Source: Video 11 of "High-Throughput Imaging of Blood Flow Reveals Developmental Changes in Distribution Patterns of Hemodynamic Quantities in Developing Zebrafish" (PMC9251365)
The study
The authors film fluorescent red blood cells in living, anaesthetised zebrafish from 2 to 6 days post-fertilization (dpf), and from these films estimate flow speed, vessel diameter, hematocrit (red cell fraction of the blood), viscosity and wall shear stress in trunk vessels.

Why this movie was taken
It belongs to a validation set of seven 2 dpf fish, injected with control or gata1 morpholino to vary hematocrit. This is fish M4, given gata1 morpholino (1 nl of 0.1 mM). The line is Tg(gata1:dsRed);Tg(kdrl:EGFP): red marks red blood cells, green marks endothelial cells lining the vessels. Single panel, mid-trunk to tail, 80x magnification; by the paper's image convention, head end left and dorsal up. Recorded at 100 frames per second for 2000 frames and played back at 100 fps; this file has 600 frames. A small date and time stamp is at upper left. No scale bar.

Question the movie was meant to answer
How many red blood cells circulate in this fish, in which vessels, and how do they move?

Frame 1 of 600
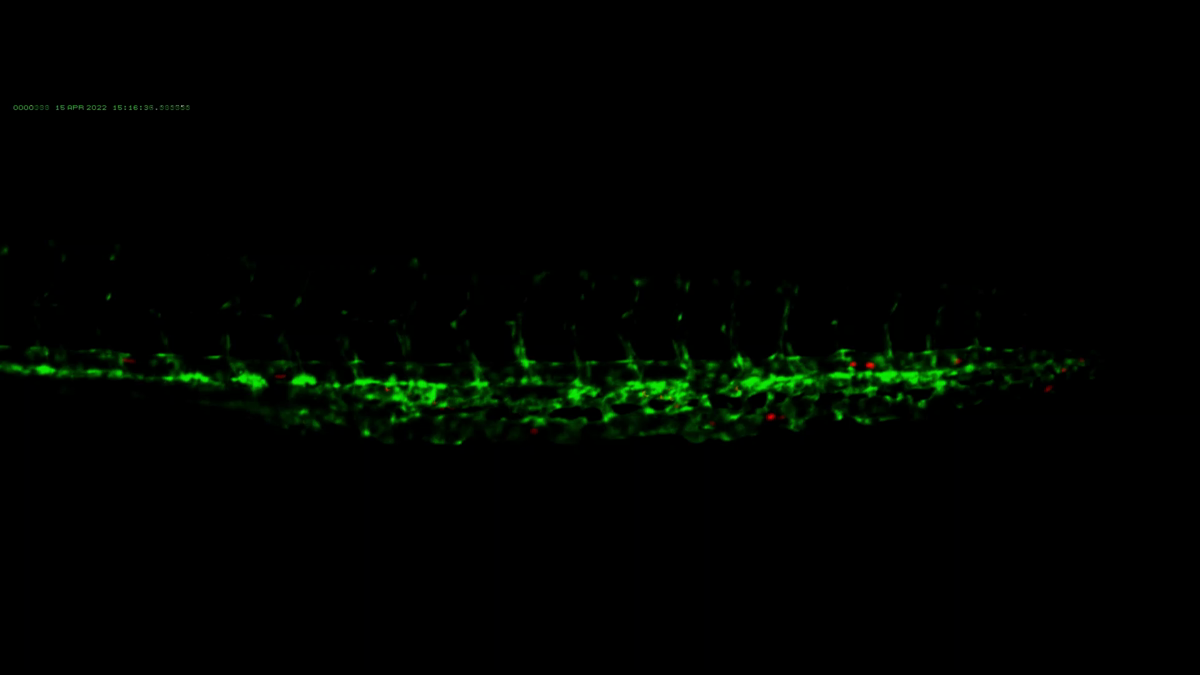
The trunk and tail circulation of a 2 dpf zebrafish works as a loop. The heart drives blood tailward through the dorsal aorta, which turns near the tail tip into the caudal vein and its plexus, and the veins carry blood headward. Intersegmental vessels climb between the somites toward the dorsal longitudinal vessel. In this line kdrl:EGFP marks the endothelium and gata1:dsRed marks red cells. Gata1 drives erythroid differentiation, so a partial knockdown should leave plasma flowing with few cells in it, letting the authors test how hematocrit affects viscosity and wall shear stress.

The vascular bed here looks largely assembled: the aorta's thin walls lie above the brightly labelled vein, which opens ventrally into a honeycomb plexus, and intersegmental vessels rise at regular intervals, though they are faint and broken dorsally. Red cells are very sparse, only about a dozen, lying singly in the aorta, along the ventral plexus and near the tail turn; I see none clearly in the intersegmental vessels, and the tiny specks over the vein are too small to call cells. This fits a strong loss of erythrocytes, although dsRed depends on the gata1 promoter, so some remaining cells could be too dim to count. A few cells toward the head look drawn out along the vessel, probably blurred by flow, but one frame cannot establish speed or direction.

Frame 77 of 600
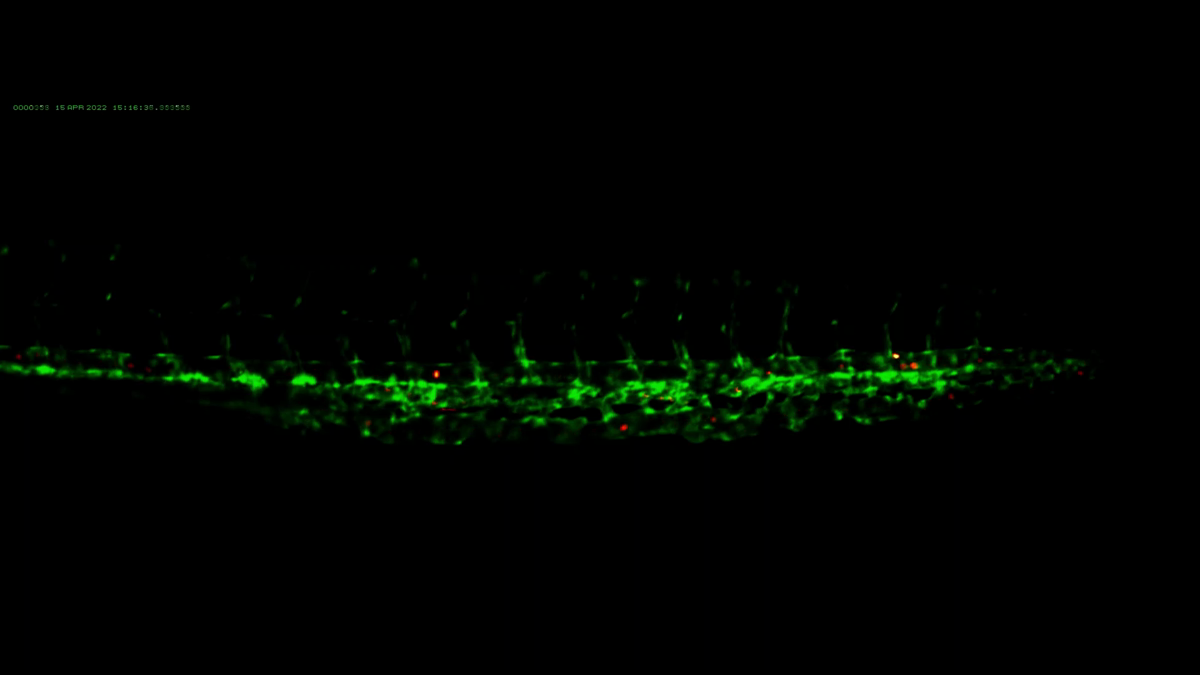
The few remaining red cells are being carried through the full tail loop, so this fish has an active circulation with very low hematocrit. The set of dsRed cells in the aorta, near the tail turn and in the ventral plexus is replaced again and again, while the kdrl:EGFP vessel walls stay put. The count fluctuates around a dozen, as expected when so few cells pass by chance. Plasma presumably fills the lumen between them.

A bright plexus cell with a dimmer companion runs headward across about half of the ventral plexus in 17 frames, which shows the venous return directly. Most other cells move too far between views to be matched.

A few small dsRed specks over the vein keep their places and brighten and dim in step with one another although they lie several segments apart. Blood cells would not do that, so these are probably an imaging artefact and I leave them out of the count. I see no cell climbing the intersegmental vessels, though one now lies at the aortic roof near an intersegmental base. Scarcity, dimness or incomplete lumens could explain this.

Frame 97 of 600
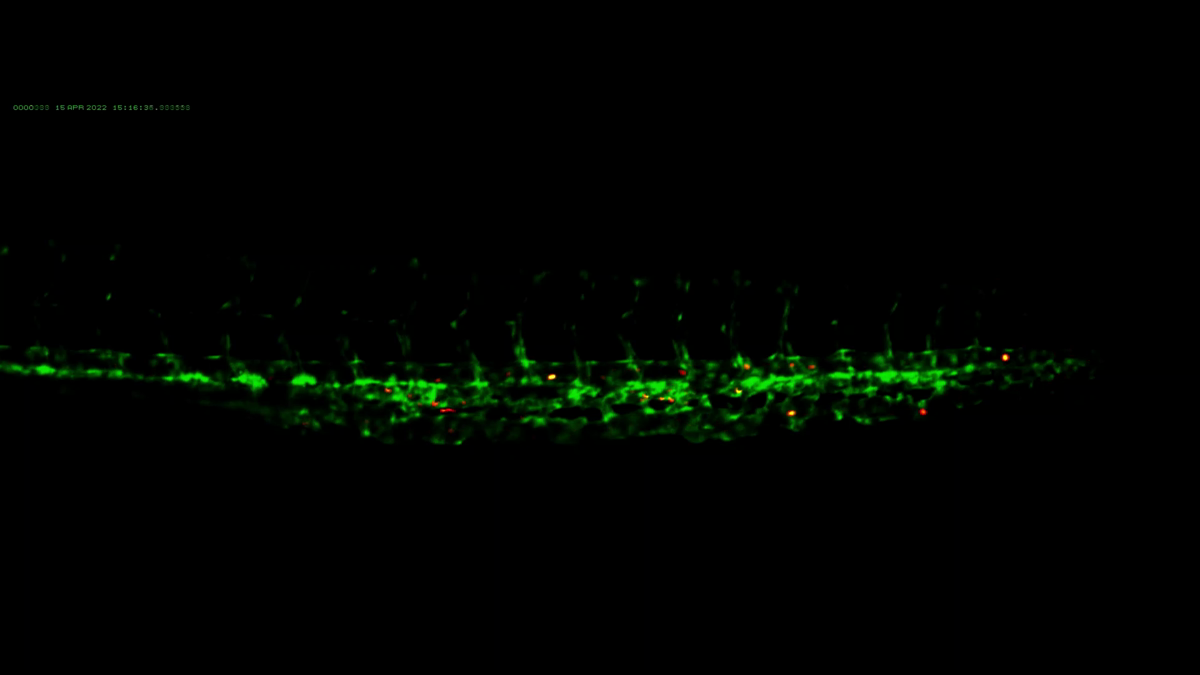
Red cells move tailward down the aorta in heartbeat-driven surges and return headward through the ventral plexus more evenly. A lone aortic cell in mid-trunk barely advances at first, then jumps several segments, slows again and surges on, ending near the tail tip as the bright cell there now. A second cell behind it and another near the tail slow at the same moment, so the cause is shared pressure rather than local obstruction. The slow phases recur about ten frames apart, presumably one cardiac cycle. During the first of them a ventral plexus cell still moves headward faster than the lone aortic cell, which suggests that compliance and branching damp the pulse.

Another cell rounds the turn differently: it stops at the extreme tail tip for nearly a whole beat and leaves headward only with the next surge, so part of the turn is slow water beside the main stream.

The cell noted at the intersegmental base stayed in the aorta; initially it lagged a deeper pair, probably because flow is slower near the wall. I still see no intersegmental traffic.

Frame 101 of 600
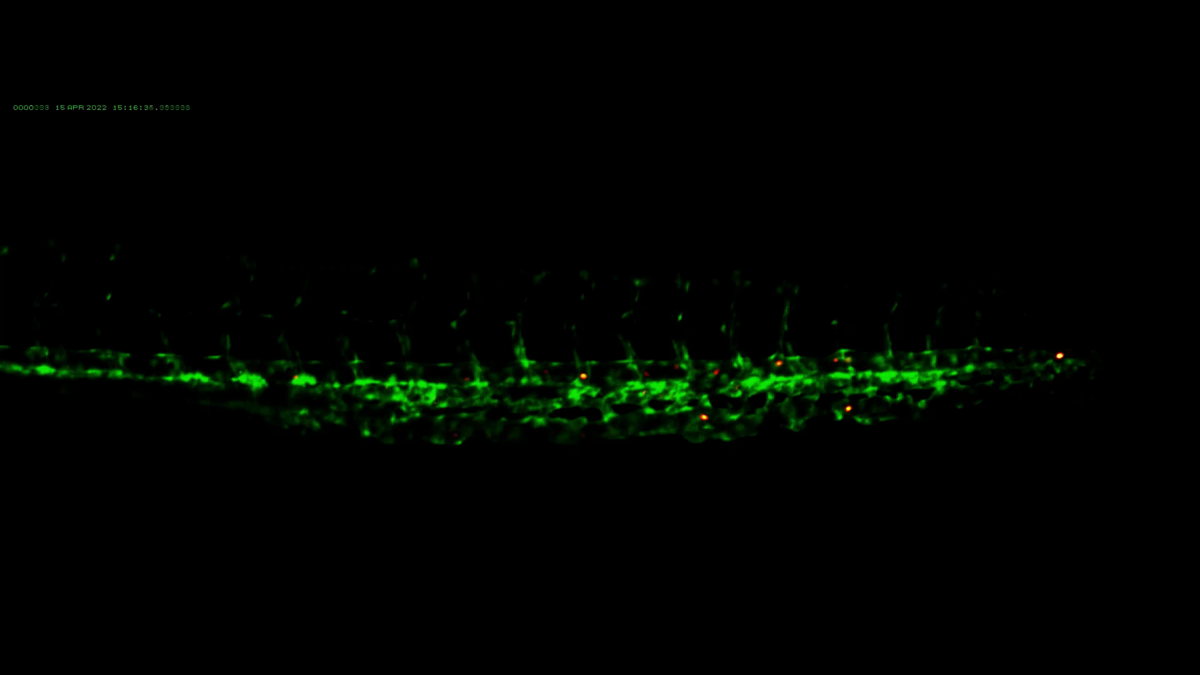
The heart's driving pulse is fading in the mid-trunk aorta while blood keeps draining through the tail. One aortic red cell and another about three segments closer to the tail both take progressively shorter tailward steps, as expected late in the cardiac cycle. The bright cell near the tail tip, by contrast, keeps moving at a roughly constant average rate. So the slowing is not uniform along the aorta: stored pressure in the compliant walls, a pulse delay or distal narrowing could sustain flow there. Two ventral plexus cells also keep running headward, each covering more distance than the slowing aortic cells, further support for a damped venous return.

The small specks over the vein largely vanish together by the end, as an imaging artefact would and resident cells would not, so I keep leaving them out; about a dozen cells are truly circulating. I still see no cell entering an intersegmental vessel.

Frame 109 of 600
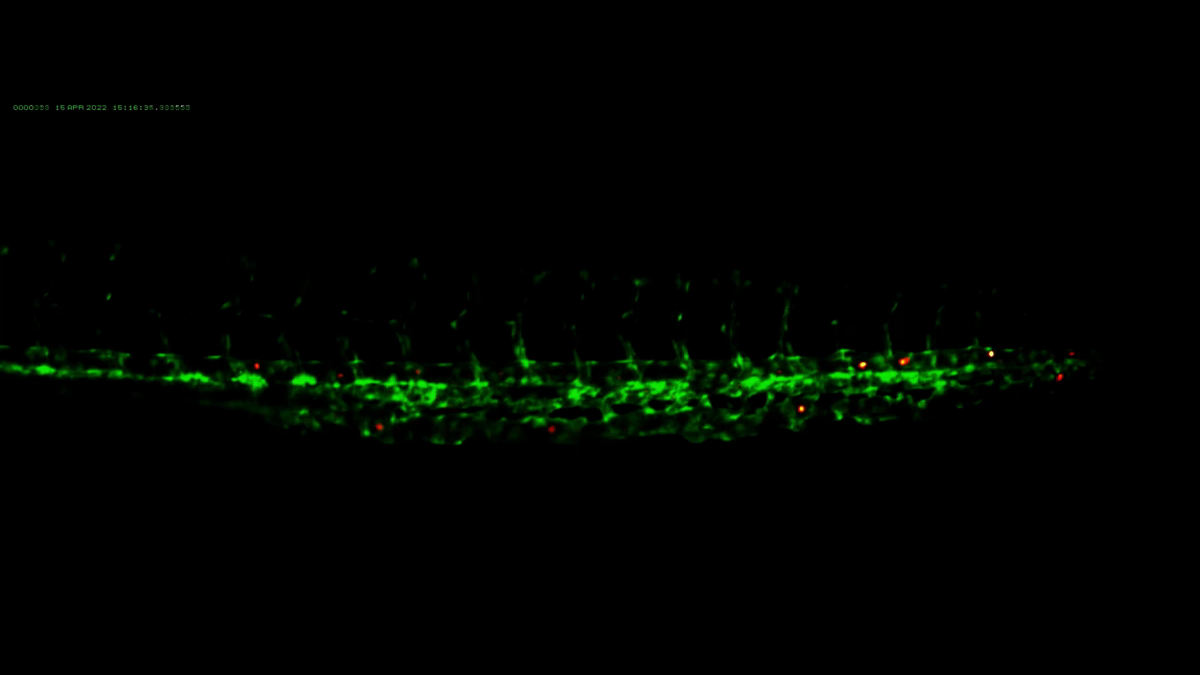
The next heartbeat drives this fish's sparse red cells around the tail turn, giving direct evidence that the aorta empties into the venous plexus. The bright cell at the tail tip appears below the vein, then runs headward along the ventral plexus. Later an aortic cell follows it, dipping ventrally at the tip and starting back.

The mid-trunk aortic cells, nearly stalled at first, surge together and then slow together, including one newly arrived from the head end. Over the last steps the aortic cell nearest the tip advances farther than those upstream, again suggesting that wall recoil or pulse delay sustains distal flow. Plexus cells slow during the opening stall too, though they still move somewhat farther than the aortic cells; they lag the aortic cells at the peak of the surge and outpace them again as it fades. Venous return is therefore pulsatile but damped, with only a small delay; comparing vessels within the same intervals avoids the uncertain frame timing.

About a dozen cells circulate, with none visible in intersegmental vessels.

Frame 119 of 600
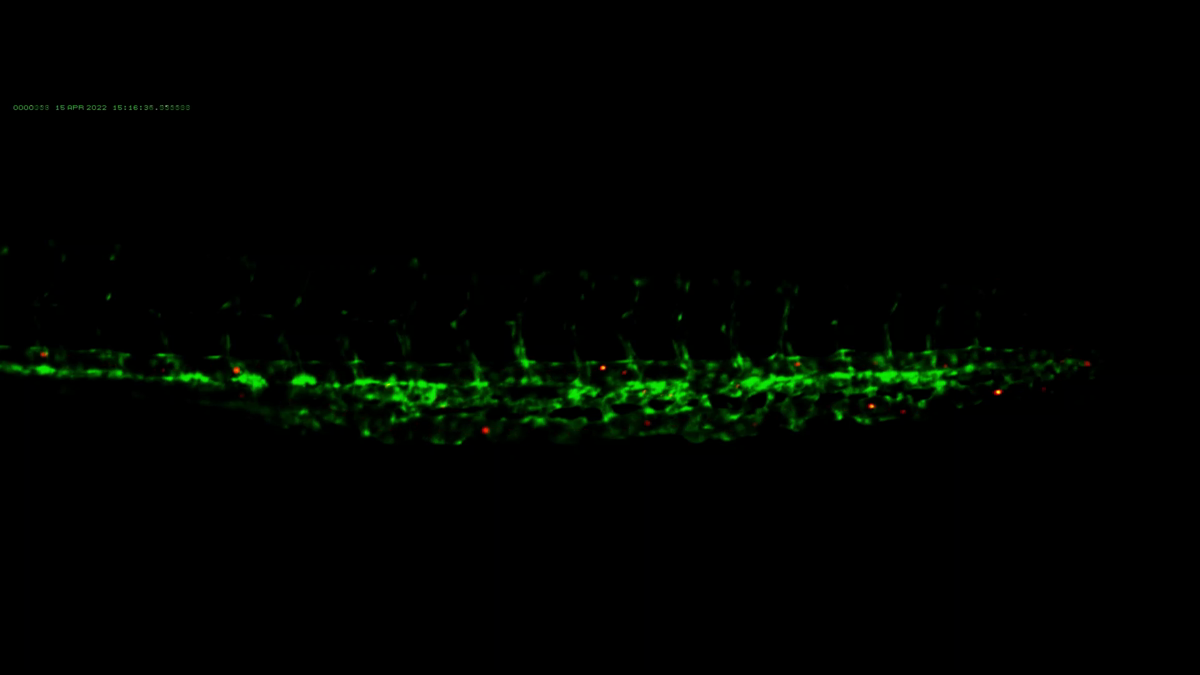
Another heartbeat passes through the loop, and the vein registers it later and more gently than the aorta. The mid-trunk aortic red cell creeps at first, then crosses several segments in two big steps and slows abruptly, together with the aortic cells ahead of and behind it. A ventral plexus cell also quickens, but mostly late in the aortic surge, when it is still the slower of the two. It then keeps running headward as the aorta slows, and over the last step covers more than twice the aortic distance. This supports the damped, delayed venous return proposed earlier, probably through wall recoil plus the resistance and branching of the plexus.

Near the tail end, a bright cell reaches the caudal aorta, dips ventrally and reappears headed back along the plexus, while another lies farther toward the tip. Blood may therefore cross at more than one point, though cell identities are inferred.

Hematocrit stays very low, with about a dozen cells and still none visible in intersegmental vessels.

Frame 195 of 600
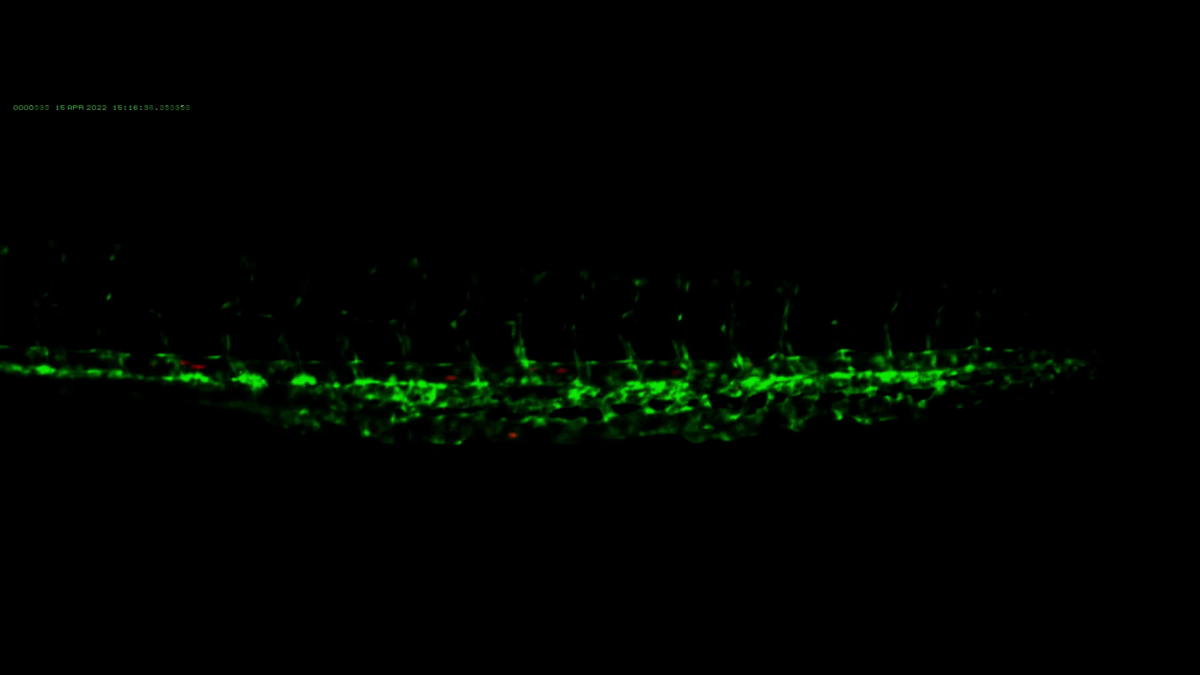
A gap in red cell supply is passing through the loop. Midway through the interval almost no cell enters the anterior trunk aorta for about one and a half beats. The last cells ahead of the gap round the tail turn and run back along the ventral plexus, and the distal aorta has now been empty for more than a beat. A new group has meanwhile come in from the head end and is spread along the trunk and mid-tail aorta, so of the eight or so dsRed cells in view all but one or two lie there. With so few cells, such gaps are expected by chance. Plasma flow has not stopped, since the last plexus cell keeps travelling headward throughout.

The current aortic cells look drawn out along the vessel and dim, whereas those in the slow phase just before were compact and bright. They are blurred by a systolic surge, in which aortic cells cover at least ten times more ground per frame than at the end of the slow phase.

The specks over the main vein still flicker in place and stay excluded, and no cell is clearly in an intersegmental vessel.

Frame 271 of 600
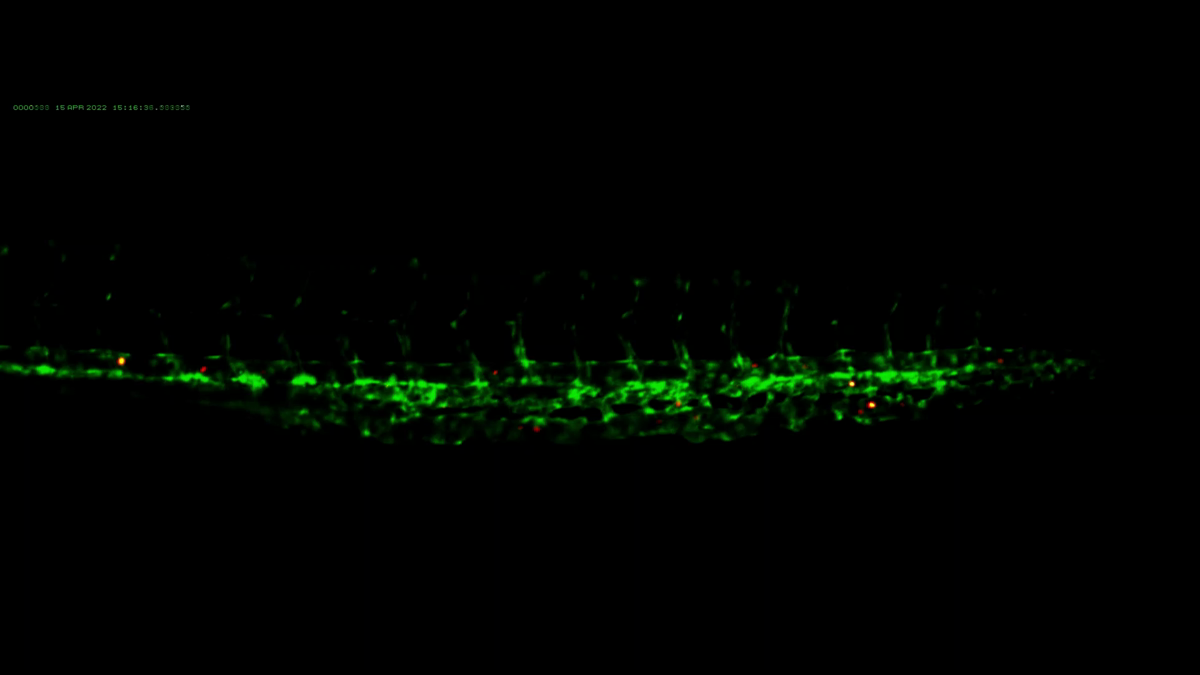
Red cells do pass through the intersegmental network, and two of them trace complete arches from aorta to vein. A bright dsRed cell at the aortic roof enters an intersegmental vessel as a surge begins and climbs to the dorsal longitudinal vessel within about four frames. It waits there through the slow phase, runs one segment tailward with the next surge, then comes down the neighbouring vessel, passes the level of the aorta and reaches the vein about three beats after it entered. Near the tail a second cell climbs from the aorta, crosses one segment headward, descends and then creeps headward in the dorsal part of the vein, several times slower than cells in the ventral plexus. Each loop thus has an arterial and a venous limb, the known plan of this network [PMC8971683], while dorsal flow runs tailward in one loop and headward in the other. A fainter cell climbs at the first site one beat ahead of the bright one and comes down a vessel at the same level, perhaps its partner on the other side of the body.

The empty tail was a chance gap: the group behind it refills the distal aorta, the tip and the ventral plexus. Cells now look compact, in a slower phase, and number about fifteen.

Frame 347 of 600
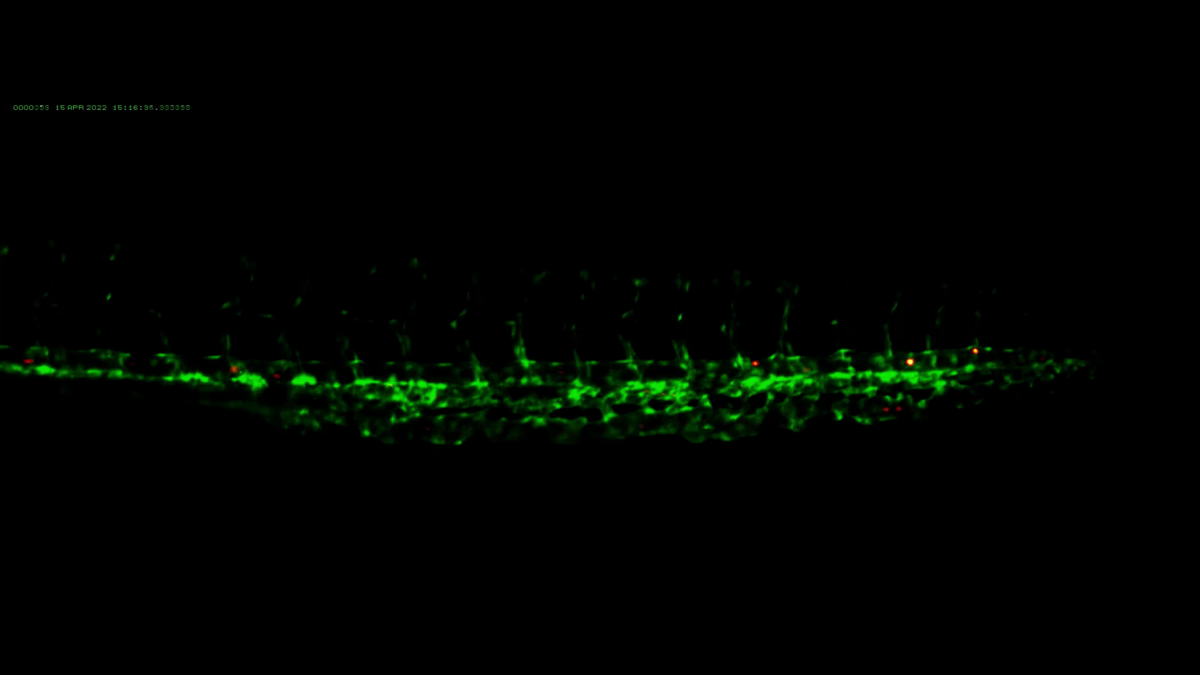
A single red cell can probably be followed through nearly the whole visible circuit, showing how quickly blood still turns over in this fish. One unusually bright dsRed cell starts in the anterior trunk aorta, appears in the mid-tail aorta, then near the tail end, and next a bright cell lies well headward in the ventral plexus. Its brightness and orderly progress suggest one cell, though the turn itself fell between views. At the roughly ten-frame beat inferred earlier, that trip took only about four heartbeats.

As it returns, the trunk aorta is almost empty. A close pair then enters from the head end, with another bright cell ahead, and reaches mid-trunk by the following view. Red cells therefore arrive in irregular clusters, probably by chance at this low hematocrit.

The aortic cells now look compact, probably in a slower phase. One lies at the aortic roof below an intersegmental vessel, but entry is not shown; I see no clear intersegmental traffic this interval.

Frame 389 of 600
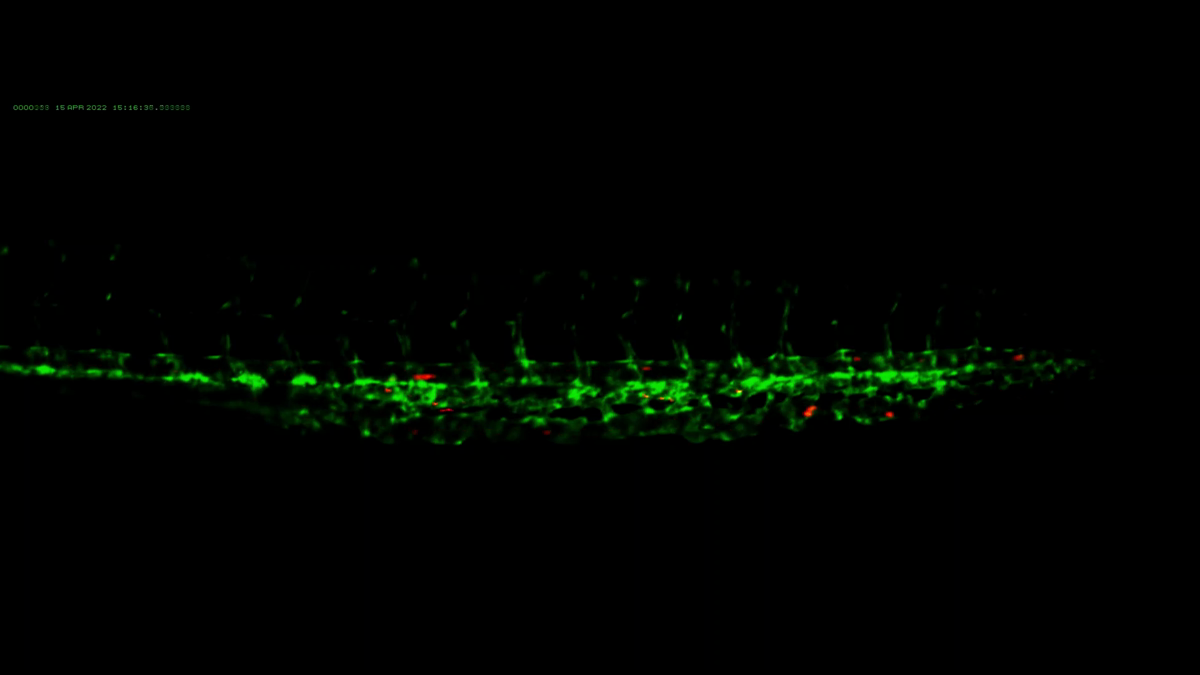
A small group of red cells rides the aortic stream around the tail turn almost together, filling in a step missed in the last circuit I described. Two touching dsRed cells and a brighter one close behind reach the distal caudal aorta; with the next surge all three round the tip and lie in line in the ventral vessel beneath the tail. By now an apparent pair has moved headward along the plexus, with a single cell trailing by a wider gap. If these are the same cells, the cluster survived the turn and then began to spread, probably because plexus channels and positions across the lumen differ in speed.

Not every cell turns so quickly. Earlier, a lone cell that reached the extreme tip stayed there for more than one beat, while another swung past it on the outside and ran on headward. It was released by a later surge, so it was held in a slow pocket of the turn rather than permanently lodged.

Another small group has entered from the head end and reached the mid-trunk aorta, drawn out now, probably by a surge. About a dozen cells remain visible, none clearly in intersegmental vessels.

